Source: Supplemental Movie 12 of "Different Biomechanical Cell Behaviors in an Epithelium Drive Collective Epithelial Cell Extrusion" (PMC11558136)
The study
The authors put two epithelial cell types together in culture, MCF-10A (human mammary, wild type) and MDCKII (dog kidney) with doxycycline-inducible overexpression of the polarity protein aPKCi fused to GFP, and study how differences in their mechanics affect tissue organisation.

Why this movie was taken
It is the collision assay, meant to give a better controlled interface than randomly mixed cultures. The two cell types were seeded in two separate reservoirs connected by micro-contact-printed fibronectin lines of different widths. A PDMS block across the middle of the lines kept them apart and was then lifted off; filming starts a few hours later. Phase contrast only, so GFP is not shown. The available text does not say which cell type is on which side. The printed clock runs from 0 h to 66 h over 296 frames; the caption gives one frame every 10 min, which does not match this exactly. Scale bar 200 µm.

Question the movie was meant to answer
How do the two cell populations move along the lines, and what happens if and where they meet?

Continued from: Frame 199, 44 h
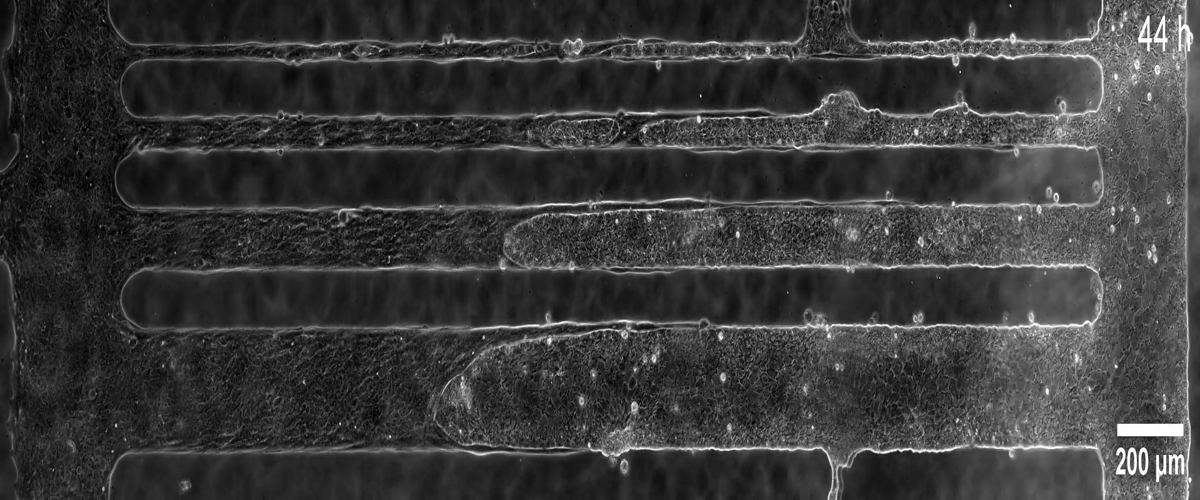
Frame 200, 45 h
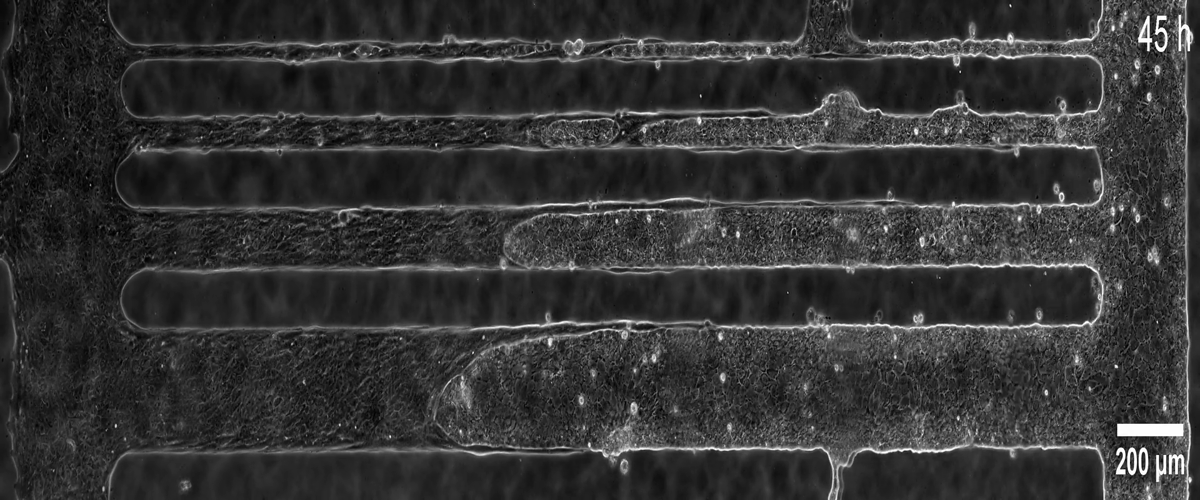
The two populations keep their near-stalemate over this interval of about a quarter of an hour. The cobblestone caps on the two widest lines hold their position and rounded shape, and the island on the second-narrowest line stays separate and intact. Any remaining cobblestone creep or spindle-cell slipping is too slow to register here, as expected if tension along the contact, cobblestone cohesion and spindle-cell resistance are close to balanced.

As the optical haze over the cobblestone reservoir clears, its cells appear as a continuous sheet of large, flat polygons that grade into small, crowded cells at the line entrances. The density difference therefore persists, with no visible stream of reservoir cells feeding the lines.

Most rounded bodies on this sheet stay in place, and a group of three only shifts slightly closer together. They are probably extruded or dead cells resting on the layer, although this interval is too short to exclude mitoses.

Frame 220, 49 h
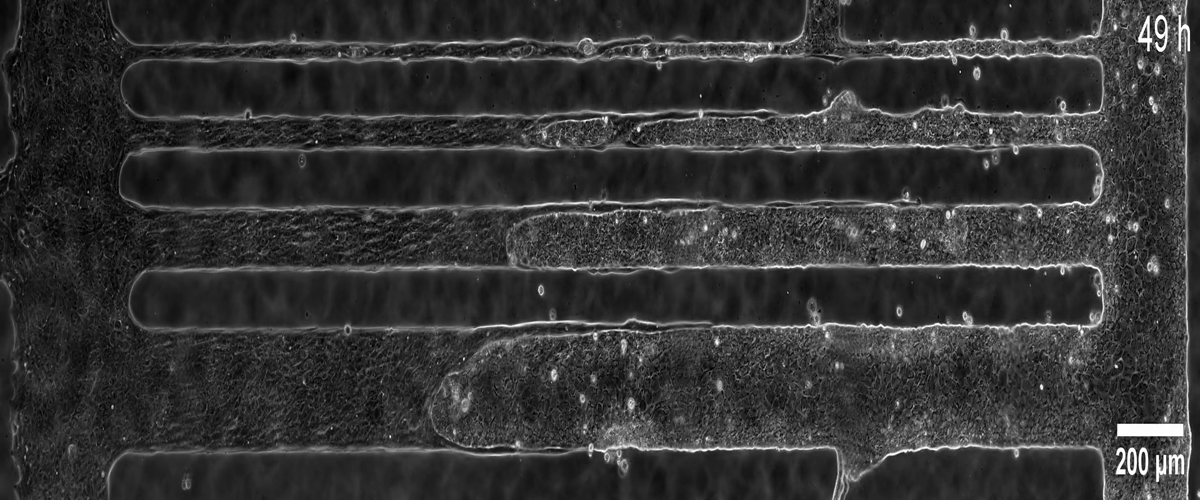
The cobblestone sheet now changes its free edge more than its front. Below the widest line, it begins spreading at about 48 h along one side of the cellular cord, and by 49 h it fills that corner with a web roughly 175 µm wide and about 55 µm deep over the non-adhesive surface. Cells there probably lack fibronectin to grip and are carried by their junctions and the cord's anchorage; in other epithelia, actomyosin contraction near the edge can close gaps over non-adherent surface (PMC4309897). Where no cord supports it, the bulge above the second-narrowest line narrows instead.

The stalemate with the spindle cells persists. The widest cap barely moves, the second-widest becomes blunter without advancing, and the island remains separate, drifting perhaps 15–20 µm further toward the spindle side.

Most rounded bodies near the line entrances on the reservoir sheet last the full four hours, which makes slow mitosis unlikely. Others wander over the bare surface, as loosely attached or shed cells would.

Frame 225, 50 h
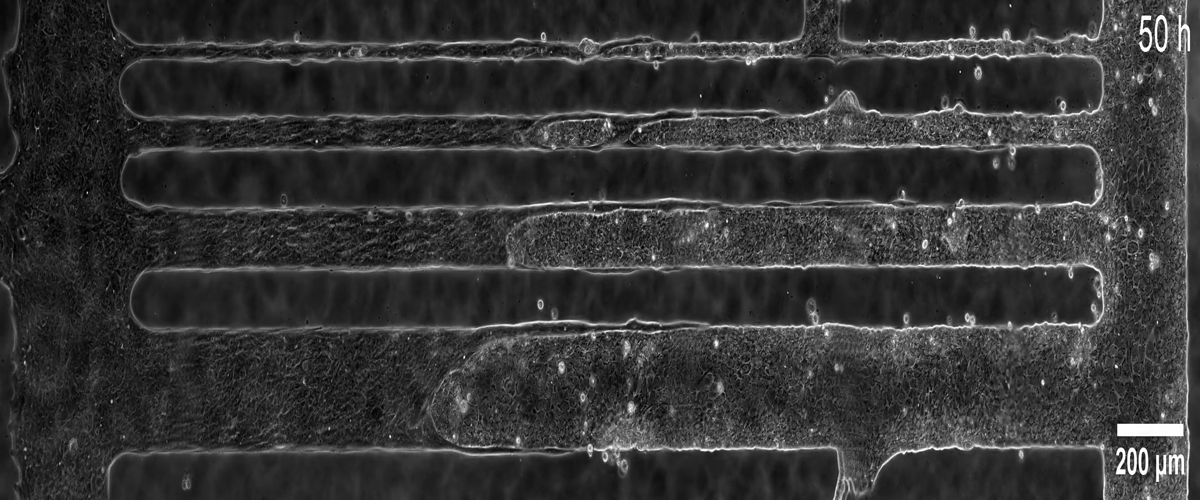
The cobblestone sheet is still extending its free edge over the bare surface while its contact with the spindle cells stands still. Below the widest line, the web deepens steadily by roughly 25 µm along the cord, to about 80 µm, but hardly widens at the line margin, so its sloping edge becomes steeper and more curved. Growth that follows the cord fits cells held up by the cord and by their junctions more than cells spreading freely on bare surface; crowding behind the edge may supply them.

Both wide caps and the island hold position, so the stalemate continues.

Within the second-widest cobblestone sheet, a granular patch about 75 µm across stays in place with much the same size. A sharp, wavy outline appears on it only while an optical haze passes over, so this is not evidence that the layer moved. It may be crowded or loosened cells, or a slightly raised part of the layer; MDCK sheets can pump fluid beneath themselves and lift into domes, but nothing here shows inflation or collapse.

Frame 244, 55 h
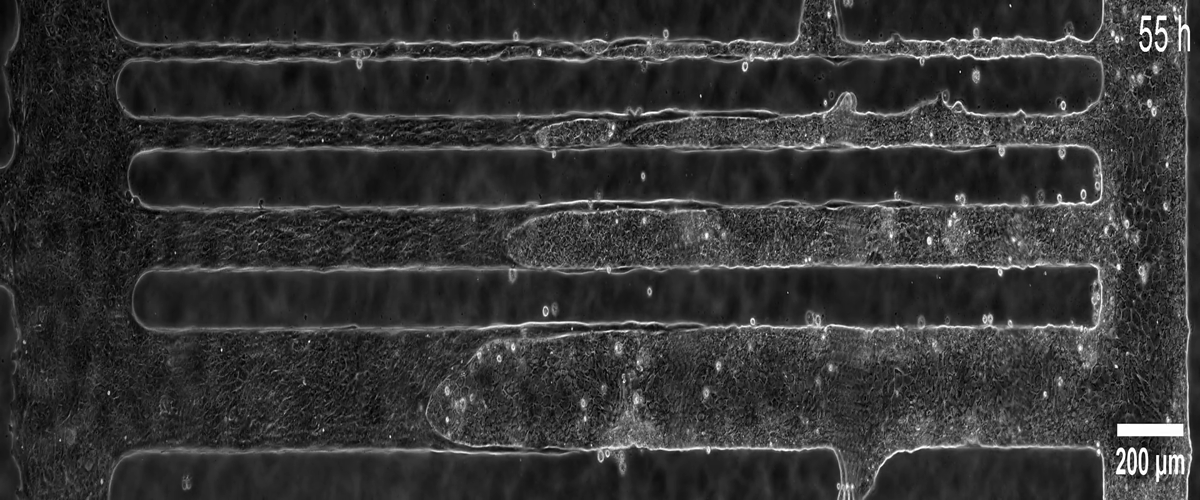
The two populations keep their stalemate for another four hours or so, with the contact only smoothing its shape. The widest cap stays put; on the second-widest the blunt front rounds into a bullet without advancing. The island stays separate and becomes no more compact, if anything some 15 µm longer. Smoothing without translocation again fits tension along the contact plus cobblestone cohesion, with little net push from either side.

The cobblestone sheet still deforms at its free edge. Below the widest line, the web follows the cord out of view by about 52 h. From about 52 h, a second, previously low cobblestone bulge grows beyond the upper margin of the second-narrowest line to roughly 30 µm, probably crowded cells held out by their junctions.

The bright cluster near the widest front breaks into several rounded bodies late on, supporting dead or shed cells. The granular patch in the second-widest sheet persists in place without swelling or shrinking clearly, which favours crowded or loosened cells over a fluid-filled dome.

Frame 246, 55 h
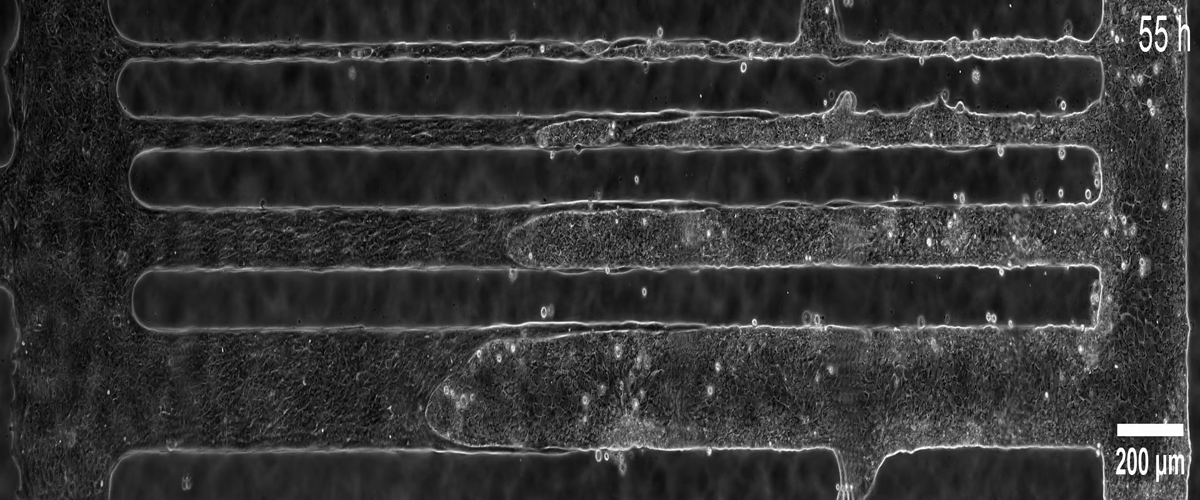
The two populations keep their stalemate over this interval, which stays within one clock hour. The cobblestone caps on the two widest lines hold their position and bullet shape, and spindle cells still separate the island on the second-narrowest line. Any continued smoothing under tension along the contact, or creep from crowding, is too slow to register here. The brief brightening over the cobblestone reservoir also reaches cell-free surface, so it is optical; once it clears, the large, flat reservoir cells still grade into small, crowded cells at the line entrances.

Only small, local changes show. Beside the island, a tiny projection at the upper margin disappears, probably a spindle cell pulling back from the non-adhesive surface, though a loose cell drifting off would look similar. The rounded bodies behind the widest cap shift slightly among themselves while the boundary beside them stays still, which supports dead or shed cells lying loosely on the sheet.

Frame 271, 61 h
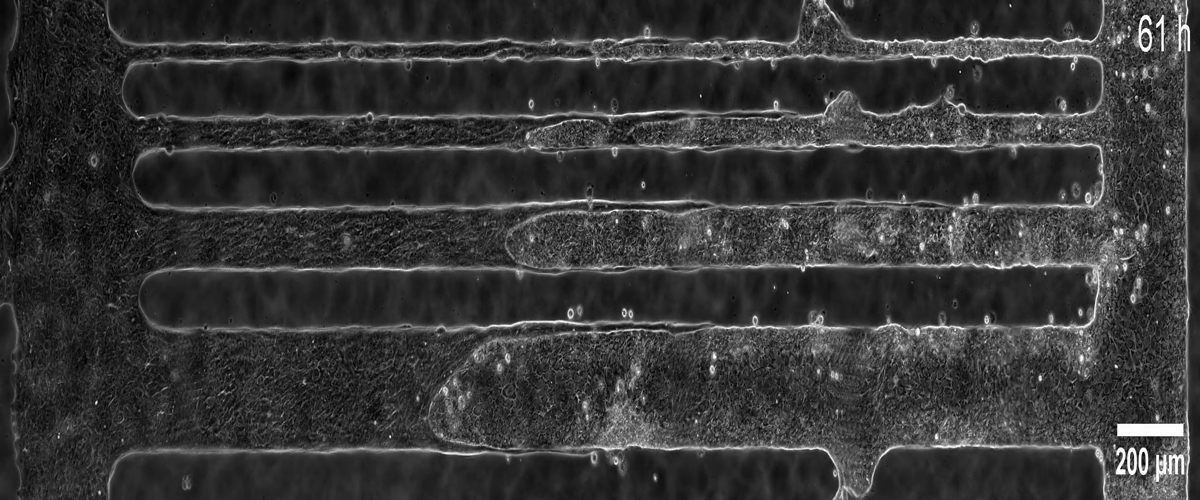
The two populations keep their stalemate on the wide lines, where both cobblestone caps stay within a few micrometres, so tension, cohesion and spindle-cell resistance still seem balanced. The second-narrowest line is the exception. There the cobblestone island pushes its leading end roughly 25–30 µm into the spindle cells, mostly after 58 h, while its rear barely moves. The island therefore lengthens slightly, perhaps through proliferation or as spindle cells yield, and its outline stays smooth.

The free edges are more active. Below the widest line, the web narrows at its base and, from about 59 h, its rounded lower end is back in view, so spreading along the cord has turned into slight retraction. The bridge above the narrowest line also tapers. Contractility outweighing weak anchorage over non-adhesive surface would explain both.

At the spindle reservoir, cells bridge the curved ends of the bare strips by about 10–25 µm, perhaps through edge tension. Crowded cobblestone cells thicken at the second-widest line's entrance by about 60 h.

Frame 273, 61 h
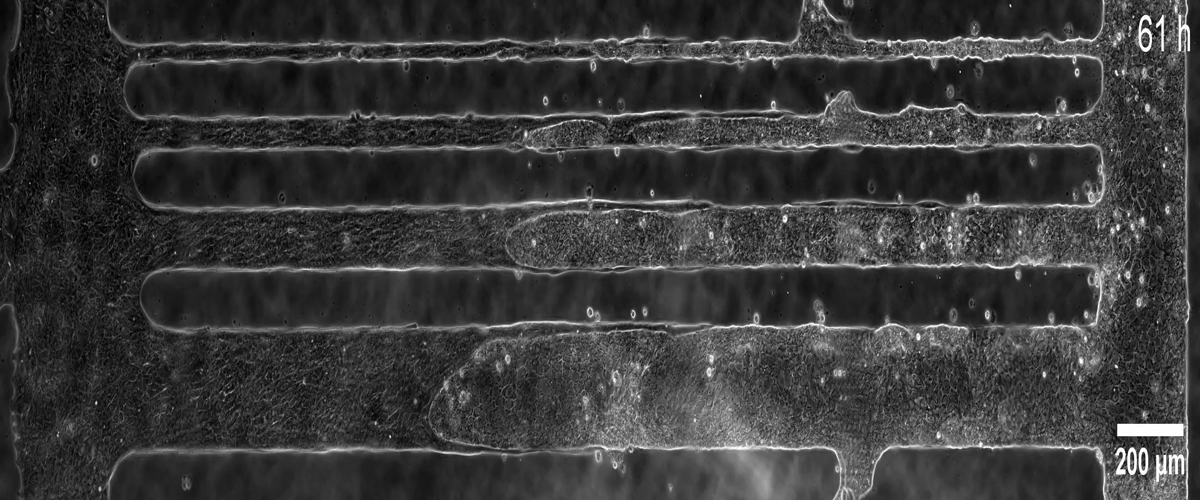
The two populations keep their stalemate over this interval, which lies within one clock hour. The caps on the two wide lines and the island on the second-narrowest line hold their positions, so the island's recent advance does not visibly continue. The brightening that passes over the cobblestone sheet is optical again.

Where the cobblestone sheet overhangs bare surface, it retreats slightly. The web below the widest line narrows at its base by perhaps 10–20 µm, and the newer bulge above the second-narrowest line loses its pointed tip, leaving a rounded body beside it. Contractility outweighing weak anchorage probably still explains this, though the tip may partly have been that loose cell.

At the second-widest line's entrance, rounded bodies rearrange by tens of micrometres while the layer beneath stays put, as expected of shed cells. The granular patch there fades and individual outlines show more clearly, so my earlier reading of crowded cells thickening may partly have been loose material.

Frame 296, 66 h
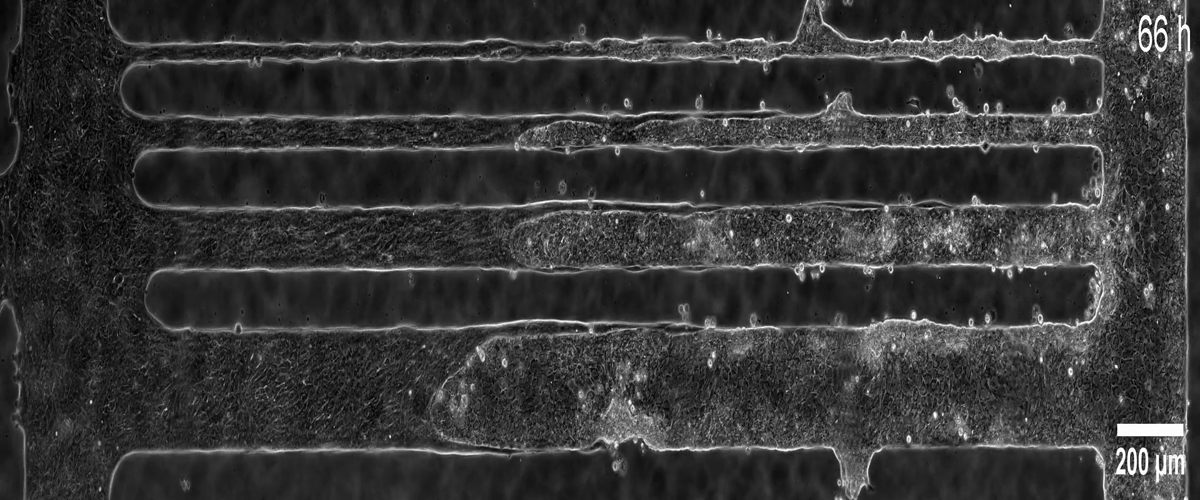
The two populations end the movie in the same near-stalemate, still sharply segregated after about 60 h of contact. The widest cap does not move and the second-widest slips back perhaps 10–20 µm. The island is again the exception: its leading end advances about 30 µm farther into the spindle cells while its rear moves little, so it continues to lengthen slowly. Tension along the contact and cobblestone cohesion probably keep the populations from mixing.

The cobblestone sheet changes mainly at its free edges. By 62–63 h its lower margin behind the widest cap lifts inward by roughly 20 µm, and the notch persists. It forms where a granular patch with shed cells has long marked the margin, so local loss of adhesion followed by contraction is a likely cause, though loose dead cells may add to the texture. The web below this line also keeps narrowing.

Around the end of the bare strip between the two widest lines, small, crowded cells thicken the border from about 62 h, while nearby reservoir cells look stretched and curved. Unequal tension is likely, but flow into the lines remains unproven.

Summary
Two epithelial sheets migrate along fibronectin lines, meet, and settle into a sharp, lasting boundary. At 0 h the spindle-shaped, loosely joined population (probably MCF-10A) faces a compact cobblestone one (probably MDCKII). The spindle cells close most of the gap, with first contact at about 2–3 h and most lines joined by about 6–8 h.

By 15 h spindle cells slip 300–550 µm past the cobblestone front along the line margins, and a strand of them crosses behind the leading cobblestone cells on the second-narrowest line from about 13 h, setting apart an island. The cobblestone front then rounds into smooth caps and gains ground on the widest line, roughly 190 µm between 15 and 50 h, fastest at about 20–28 h. Over those same hours the upper spindle streams still creep the opposite way, so the sheets slide past each other. On the second-widest line the cap gains about 115 µm by 36 h, then loses some. Afterwards the caps nearly stand still until 66 h, while cobblestone free edges keep reshaping over bare surface. Cortical tension along the contact, cobblestone cohesion and crowding probably act together.

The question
Movement and meeting are answered clearly for the three wider lines. Both sheets meet near the middle (0 and 15 h), do not visibly mix, and neither sweeps the other away. Spindle cells advance first and extend along the margins (15 h). The cobblestone sheet later pushes back modestly on the two widest lines, then stalls with rounded caps (36, 50 and 66 h). The island stays intact and its leading end creeps about 50 µm toward the spindle side after 55 h.

Overall the answer is partial. Phase contrast does not prove which population is which, although in the study's mixed cultures compact clusters with smooth borders, surrounded by spindle-forming cells, look the same. The narrowest-line interface becomes hard to follow, and no forces are measured. With one line per width, any effect of width is only suggestive.

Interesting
1. Spindle cells retreat from some margins after invading them: the upper stream on the widest line shortened by 150 µm or more between 28 and 36 h, then stayed near its reduced reach or regained a little, and the lower one shortened as well. Weak junctions or competition for fibronectin could explain this. I am moderately sure of the retreat, unsure of the cause. Labelling both nuclei and laminin or fibronectin, with confocal sections, would show whether cells withdraw, die or are covered.

2. At the spindle reservoir, cells extend over the curved ends of two bare strips by roughly 85–90 µm between 0 and 66 h; the cobblestone reservoir hardly does. Edge tension or deposited matrix could carry them; in other epithelia, contractility near the edge can close gaps over non-adherent surface (PMC4309897). The difference is fairly clear, the mechanism a guess. Blebbistatin and matrix staining would separate these.

3. The stalemate follows the time when spindle cells become a dense, fine-textured layer and rounded, probably dividing cells become rare (about 32–36 h), so jamming may stop the front as much as balanced tension. When sheets of one cell type collide, the denser sheet displaces the other and the boundary later stops (PMC9276766), so falling density difference is a third possibility. I am unsure. Nuclear tracking, proliferation block and laser ablation of the boundary would distinguish them.

